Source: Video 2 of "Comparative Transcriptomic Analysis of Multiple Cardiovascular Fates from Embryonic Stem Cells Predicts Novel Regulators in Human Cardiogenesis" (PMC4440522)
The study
The authors compare gene expression in human embryonic stem cells, cardiovascular progenitors and the heart-muscle, smooth-muscle and endothelial cells made from them. They then test candidate signalling pathways in human Y1 iPS cells grown as embryoid bodies (EBs, floating cell clusters) and differentiated towards heart muscle.

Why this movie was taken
It is one of a pair comparing beating in EBs treated with lithocholic acid (LA, a small molecule that blocks ephrin ligands from binding their EphA/B receptors) and in control EBs given the solvent DMSO. In this experiment the treatment ran from day 4 to day 20 of differentiation. The caption does not say which of the pair this is, so the file may show either LA or DMSO; the LA dose and exact day of filming are also not stated. Single panel, many EBs in one field, bright on a dark background. No fluorescent marker is mentioned. Frame interval and scale are not given.

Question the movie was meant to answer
Do EBs in this field beat, and if so, which ones and what fraction of them?

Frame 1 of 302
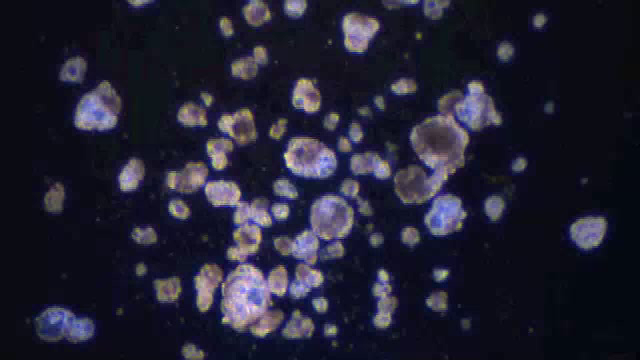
Each of these floating clusters is an embryoid body, a ball of human iPS-derived cells that has been pushed through mesoderm and cardiac progenitor stages toward heart muscle. The field holds dozens of them, from small compact clusters to large bodies with a thin, light-scattering rim around a darker interior, which are probably cystic or fluid-filled. Several bodies are lobed or joined, including a chain of two dark-centred bodies linked to a denser, irregular cluster, so neighbouring aggregates have probably fused. Contrast here comes from scattered light, so cell identity cannot be read from it.

In cardiomyocytes generally, spontaneous depolarisation opens calcium channels, calcium released from the sarcoplasmic reticulum activates the sarcomeres, and gap junctions spread the beat, so a muscle patch tugs rhythmically on the whole body. Ephrins and Eph receptors are contact signals that guide cell sorting, adhesion and fate. The experiment asks whether blocking them with lithocholic acid from day 4, around the progenitor stages, changes how many bodies come to beat; this file could be either the treated or the DMSO culture.

The bodies are largely intact, but one still frame cannot show contraction. Repeated local shortening that returns to the same shape would reveal it, whereas whole-body drift would not.

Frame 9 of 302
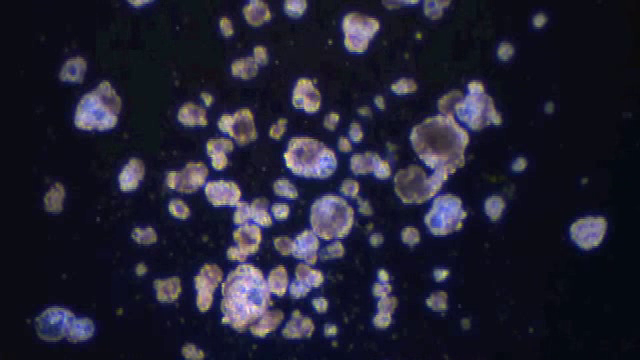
No embryoid body visibly contracts over this short stretch. The lobed bodies, the thin-rimmed ones and the fused chain all keep their outlines and their spacing from neighbours, with only slight flicker in surface texture from video compression.

This does not show that the bodies lack heart muscle. Human iPS-derived cardiomyocytes in other cultures often beat about once every one to two seconds, resting between beats while calcium is pumped back into the sarcoplasmic reticulum and the membrane drifts toward its next threshold. If the movie runs at ordinary video rate, eight frames cover only about a third of a second and could fall wholly within such a pause. Small or deep muscle patches might also shorten too little to move the surface at this magnification.

The bodies are not drifting either, so they have probably settled on the dish floor, and any later rhythmic tug should stand out against this resting state.

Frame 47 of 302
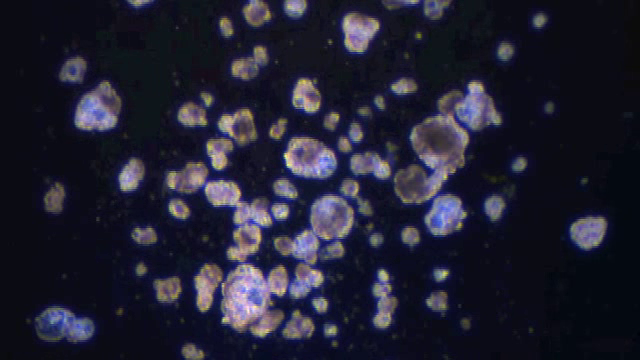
Heart muscle in the fused chain is contracting. Starting near frame 19, the larger dark-centred body shortens within a few frames: its lower half, where the tissue bridge inserts, is drawn sideways and the wall facing away from the free margin moves inward, so the free margin is pushed slightly outward. The body holds this shape briefly, then springs most of the way back by about frame 28 and relaxes the rest slowly. That fast pull and slower release is what sarcomere shortening followed by calcium reuptake should look like. The movement is only about 1 to 2% of the body's diameter.

About 25 frames later, at frames 43 to 45, the bridge gives its own quick tug toward the smaller dark-centred body and is nearly back by frame 47, while the larger body stays relaxed. The chain therefore holds at least two contracting patches, one in the larger body and one in the bridge or the adjoining part of the smaller body. At ordinary video rate the gap is about 0.8 seconds, so either the excitation crosses the bridge very slowly or each patch has its own pacemaker.

The dense cluster beside the chain and the lobed and rimmed bodies elsewhere do not contract detectably, so they probably lack enough working muscle, or are paused.

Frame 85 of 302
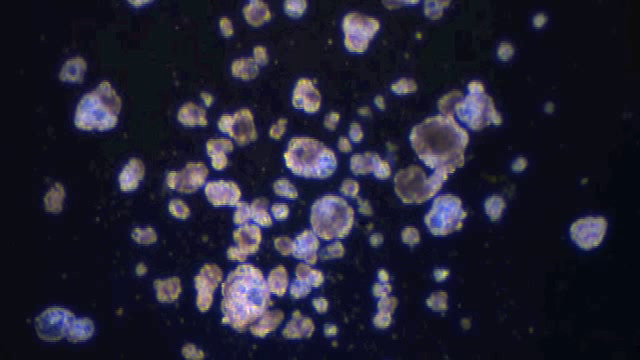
The fused chain relaxes and then starts its second beat. After its tug the bridge does not simply stop at rest: it swings the other way, away from the smaller body, holds there at about frames 54 to 58 and settles by the mid-60s. This could be elastic recoil as the muscle relaxes, or a later contraction of tissue on the opposite side.

The larger dark-centred body stays at rest until about frame 83, when it shortens again with the same pattern as before: the lower half is drawn sideways and the free margin shifts outward, close to its full extent by frame 85. This beat begins 64 frames after the first, about 2.1 seconds at ordinary video rate, or roughly 28 beats a minute. Other human iPS-derived embryoid bodies have been recorded at about 70 beats a minute (PMC6770295), so this would be slow pacing, as long as playback is in real time.

A repeat at the same place with the same shape makes spontaneous cardiac pacing the likely cause. The other bodies remain still.

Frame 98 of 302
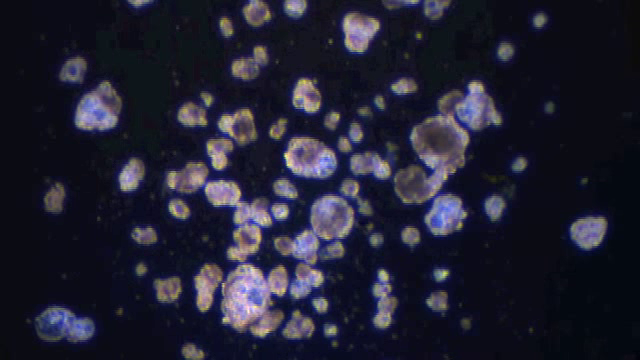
The larger dark-centred body of the fused chain finishes its second beat. It holds the shortened shape until about frame 90 and then springs back, so its free margin moves inward and its opposite wall moves outward, reaching the resting outline by about frame 96. At ordinary video rate the hold lasts about a fifth of a second and the release a little longer, similar to contraction and relaxation in human iPS-derived heart muscle elsewhere. Release of this kind follows when calcium is pumped back into the sarcoplasmic reticulum and the stretched passive tissue pulls the muscle out again.

The bridge and smaller body follow the larger body's movement only faintly and have not yet given a tug of their own, so mechanical pull does not carry strongly across the bridge. The solid and compact bodies elsewhere hold their shape.

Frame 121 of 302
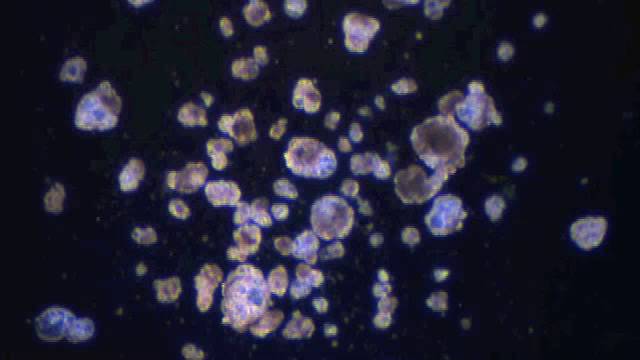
The second contracting patch of the fused chain fires while the larger dark-centred body rests. At frames 106 to 107 the bridge is pulled sharply toward the smaller body, together with that body's near and lower edges; it recovers by about frame 112 and then swings the opposite way, reaching its extreme near frames 117 to 121. This repeats the earlier sequence, 62 frames after its first tug.

The delay after the larger body's beat is about 23 frames here and was about 25 in the first cycle. A fixed conduction path would give a fixed delay, so two patches pacing themselves at nearly the same rate look somewhat more likely, though two cycles are too few to decide. At ordinary video rate the delay is about 0.8 seconds, very long for a wave crossing a short, well-coupled strip of heart muscle. Poor gap-junction coupling, or non-muscle tissue in the bridge, would explain either case. The other bodies remain mechanically quiet.

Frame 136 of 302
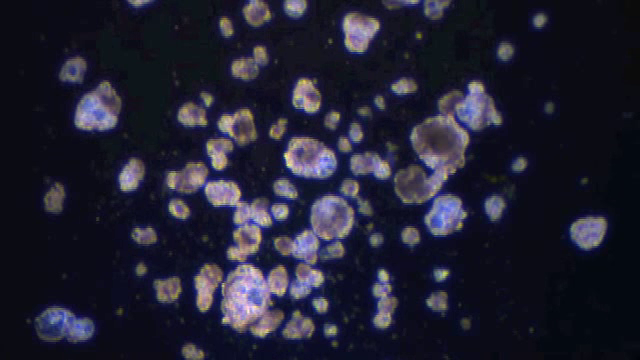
The fused chain is between beats. The bridge settles back from its opposite swing and is close to its resting position by about frame 130, while the larger dark-centred body keeps its relaxed outline throughout. In heart muscle generally this is when calcium has been returned to its store and the pacemaker membrane is drifting toward threshold again.

The small oval and lobed bodies toward the edge of the main group do not shorten. A contracting patch in a small cluster has less passive tissue to pull against, but its movement would also cover less distance, so weak twitches there cannot be excluded. A long pause, or too few coupled heart-muscle cells, would look the same.

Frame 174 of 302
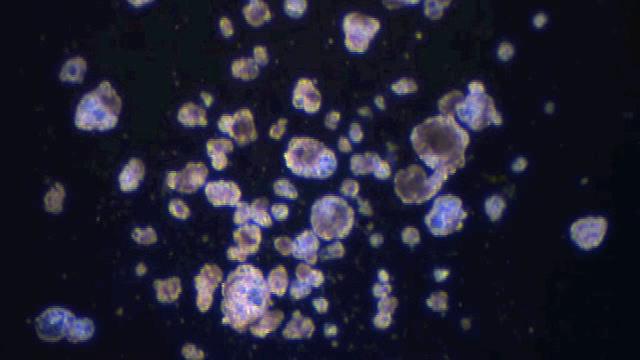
Both contracting patches of the fused chain beat again, one after the other. The larger dark-centred body shortens from frame 147, holds until about 152 and relaxes by about 158. The bridge and near side of the smaller body then tug from about frame 166, strongest near 169 to 171, and are recovering by 174. Each movement follows the path seen in earlier cycles, so the same muscle is probably being recruited each time.

The larger body has kept an interval of about 64 frames, near 2.1 seconds at ordinary video rate, and the second patch about 62. The delay between them has shortened again, to about 22 frames. Two slightly different rates with a sliding delay are what separate, weakly coupled pacemakers would produce. A single pacemaker driving both through an improving path could also shorten the delay, but would be expected to give both sites the same mean rate over a longer record.

The dense cluster touching the larger body does not move with either beat, and no other body contracts detectably.

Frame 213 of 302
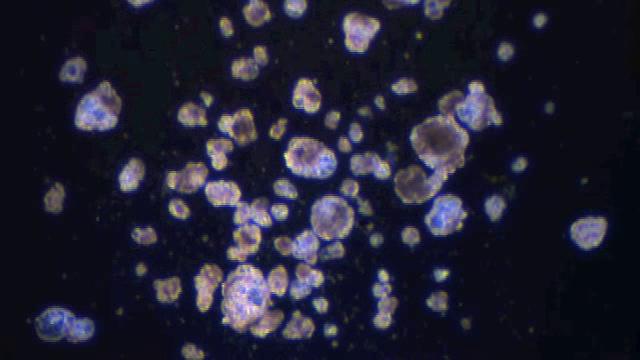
The fused chain completes one cycle and begins the next. The bridge passes through rest and swings away from the smaller body by about frames 180 to 183, then settles by about 190. Both patches are quiet for roughly 20 frames, until the larger dark-centred body starts its fourth beat near frames 209 to 211 and is close to fully shortened at 213. Its interval remains near 64 frames, a steady rhythm.

The small loose clusters around the chain do not rock in time with it. A beat that moves the body's own edge by only 1 to 2% of its diameter probably stirs too little medium to jostle neighbours, so their stillness does not argue against contraction nearby. None of them beats detectably.

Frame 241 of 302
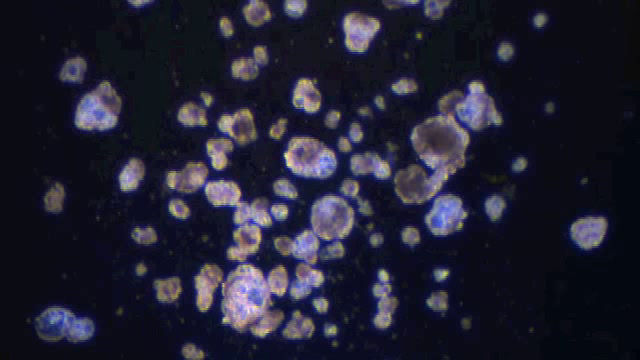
The fused chain runs through the rest of a full cycle. The larger dark-centred body holds its shortened shape to about frame 217, gives back most of the movement at once and returns to its resting outline by about frame 225. The bridge and near side of the smaller body then tug at frames 230 to 232, recover by about 237 and are swinging the opposite way by 241. The large body barely moves during the second tug, so each contraction stays mostly local.

The delay from the larger body's beat to the bridge's has now fallen to about 21 frames, from about 25 in the first cycle. This steady slide continues to favour two pacemaker sites with slightly different natural rates, joined too weakly to lock together. In other work, pairs of cardiac spheroids that were not compressed beat independently, one overtaking the other in phase (PMC8313529).

The chain is still the only place in the field where beating can be resolved.

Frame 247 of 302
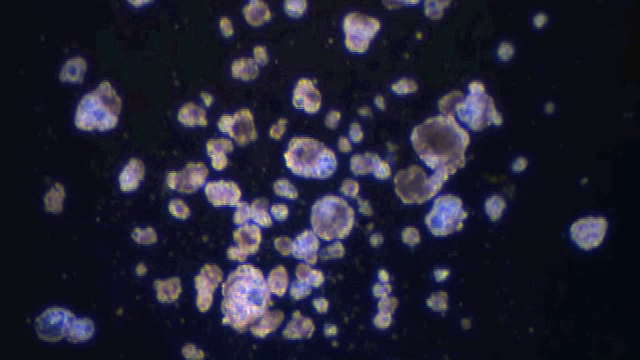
The fused chain is late in its cycle. The larger dark-centred body is relaxed, and the bridge rests near the far point of its swing away from the smaller body before starting back by frame 247. No new contraction begins in either patch.

The whole field also shakes slightly as one, contracted and quiet bodies alike, so the dish or camera was probably nudged and this shared motion is not muscle. At ordinary video rate the interval lasts about a fifth of a second, too short to say anything new about bodies that might pause for longer.

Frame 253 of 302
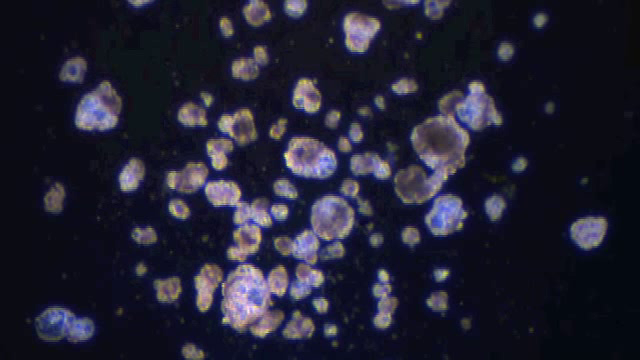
The bridge of the fused chain finishes settling toward its resting position, and the larger dark-centred body stays relaxed. Both patches are therefore in the quiet part of their cycle, when pacemaker cells are generally recharging toward threshold. No other body shortens.

The field continues to shake as a unit, which accounts for most of the difference between moments. Because every body shares it, it cannot be a beat. The stretch is shorter than the interval between the chain's beats, so it does not test for slow pacing elsewhere.

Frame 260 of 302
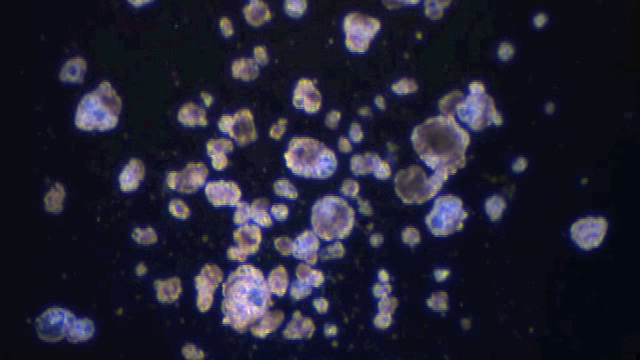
The fused chain is at rest between beats, with the larger dark-centred body relaxed and the bridge back in its resting position. The crowded group around the big, granular body shows the largest differences, but that body, the smaller ones pressed against it and the round thin-rimmed body all shift together with the rest of the field, so an outside jolt is the cause and not a pacemaker-driven beat.

With the shared motion set aside, no body in the crowded group pulls on its neighbours. Strong contraction there is unlikely over this brief stretch, while resting, weak or absent muscle would all look the same.

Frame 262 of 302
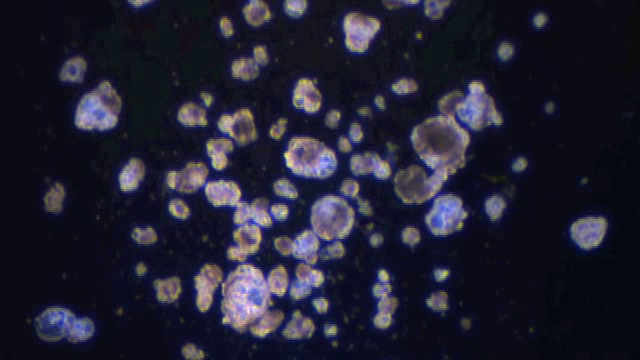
The embryoid bodies did not visibly change apart from a small shake shared by the whole field. The elongated two-lobed body beside the big granular one, the ring-like body above it and the scattered small ovals show no local shortening, and both patches of the fused chain remain relaxed.

At ordinary video rate this step lasts less than a tenth of a second, shorter than the few tenths of a second a beat usually takes in human iPS-derived heart muscle. It falls within the quiet phase of the chain's rhythm, and adds nothing about slower pacing in the other bodies.

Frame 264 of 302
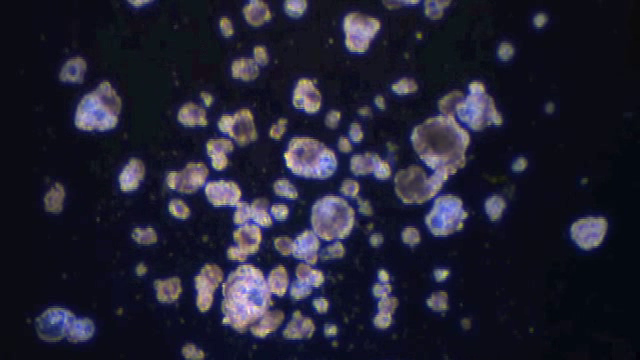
The embryoid bodies did not visibly change beyond the shared shake of the field. In the oval body with a hollow-looking part and a denser lobe, the boundary between the two stays fixed, and the fused chain remains in its rest phase.

A muscle patch confined to one part of such a two-part body would probably shift the boundary before it moved the whole outline, so this is a reasonable place to look for a local twitch. None shows, but these two frame steps last under a tenth of a second at ordinary video rate and exclude only a fast, strong shortening at this moment. The chain's larger body last beat about 50 frames ago, so at its usual interval it should not yet be due.

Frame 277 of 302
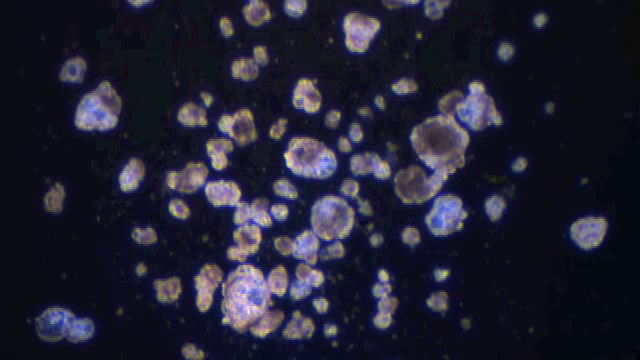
The larger dark-centred body of the fused chain begins its fifth beat. It stays relaxed until about frame 274, then shortens quickly and is close to its full extent by 277: the lower half near the bridge is drawn sideways and the free margin moves outward, with the same shape as in each earlier beat. The onset comes 64 frames after the previous one, so the pacemaker has held its rhythm to within about one frame per cycle.

That regularity is typical of spontaneous pacing in heart muscle and would be hard to get from passive settling or a random jolt. The bridge's own patch has not yet fired, and the surrounding bodies do not contract detectably.

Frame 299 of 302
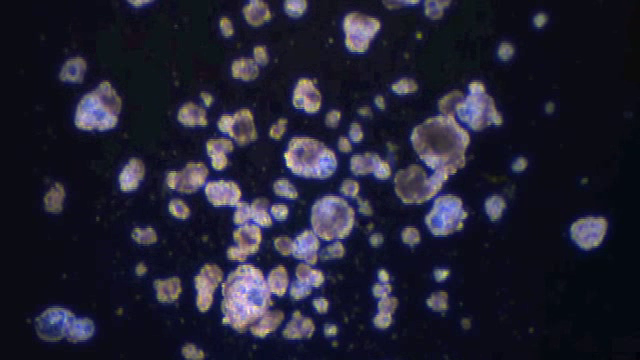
The larger dark-centred body of the fused chain relaxes from its fifth beat. It holds until about frame 279 and springs back by about 290, so its free margin moves inward again. The bridge's patch then fires at frames 289 to 292, pulling toward the smaller body, recovers by about 296 and is swinging the other way by 299.

The delay between the two patches is now about 17 frames, against about 25 in the first cycle. The larger body has averaged about 64 frames per beat and the second patch about 62, so the second is catching up on the first. Two nearly matched pacemakers with little coupling explain this best. A single driver with a changing conduction delay remains possible over so few beats, and calcium or voltage imaging across the bridge would separate them.

The dense cluster beside the chain still does not move with either beat, so it is probably neither contracting nor firmly bound to the moving tissue.

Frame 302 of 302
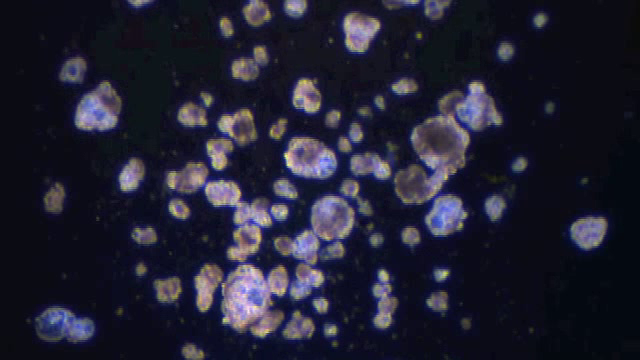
The fused chain ends the movie in mid-cycle: the bridge keeps swinging away from the smaller body after its fifth tug, while the larger dark-centred body is relaxed. The dense cluster and the small isolated bodies nearby do not contract.

The movie therefore shows beating in one fused chain, in which two bodies beat in turn, five times each in about ten seconds at ordinary video rate. That is roughly 28 beats a minute in the larger body and 29 in the second patch. None of the other bodies, well over forty of them, beats detectably. Their muscle may be absent, paused for longer than the movie, or too weak to move their surface; a calcium or sarcomere marker would help separate these. This field alone does not reveal whether ephrin–Eph binding was blocked.

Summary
Embryoid bodies are clusters in which pluripotent cells pass through mesoderm and cardiac progenitor stages, and some become heart muscle. In cardiomyocytes generally, spontaneous depolarisation and calcium release drive sarcomere shortening, and gap junctions spread the beat, so a large enough muscle patch tugs on the whole body. Ephrin–Eph contact signalling can influence cell sorting and fate, and lithocholic acid blocks it competitively and reversibly (PMC3068151), which is why treatment might change beating.

Here, one fused chain beats while the rest of the field stays quiet. Its larger dark-centred body contracts from about frames 19, 83, 147, 211 and 275, each time shortening within a few frames, holding briefly and springing back; its edges move by only about 1 to 2% of its diameter. The tissue bridge and adjoining side of the smaller body tug separately, at about frames 44, 106, 169, 231 and 292, and then swing the other way before settling. If playback is at ordinary video rate, that is about 28 to 29 beats a minute, slow beside the 70 or so recorded in other human iPS-derived embryoid bodies (PMC6770295). The true frame interval is unknown. A shake between about frames 240 and 266 moves all bodies together and is not muscle.

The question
Yes, embryoid bodies in this field beat, but very few. Two bodies joined in one chain contract, out of roughly fifty or more, so about 4% or less by body, and one of the separate aggregates. The remaining bodies show no repeated shortening. The limit is the resolution: a periodic movement as small as the chain's would be caught in about three quarters of the other bodies, so a few weak beaters, or any pausing longer than about ten seconds, could be missed.

The other movie of the pair shows a much denser field in which beating is widespread, with many aggregates contracting, several about every 25 to 40 frames. The two cultures therefore differ strongly in the share of visibly beating tissue. Neither file is labelled as LA or DMSO in what I could read, so the movies alone cannot say whether blocking ephrin–Eph binding raises or lowers beating, and one field each is not a count.

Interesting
First, the two patches of the chain keep slightly different rhythms, about 64 and 62 frames, and the delay from the first to the second shrinks from about 25 frames to 17 over five cycles. Two pacemakers with weak coupling fit best; a single driver with a changing conduction delay is less likely but possible with so few beats. Uncompressed pairs of cardiac spheroids in other work also beat independently (PMC8313529). Voltage or calcium imaging across the bridge, connexin-43 staining and cutting the bridge would test this.

Second, the bridge moves toward the smaller body and then past rest in the opposite direction. I am confident of the two-way movement. It may be elastic recoil, or two muscle strips on opposite sides firing in turn; faster, higher-magnification imaging with a sarcomere reporter would tell them apart.

Third, the dense cluster beside the chain does not move with either beat, though it appears to touch the larger body. It is probably not contracting, and either loosely attached or merely adjacent; the movie cannot say which. Labelling the aggregates differently before they meet, with troponin T staining afterwards, would show whether they fused and where the muscle lies.

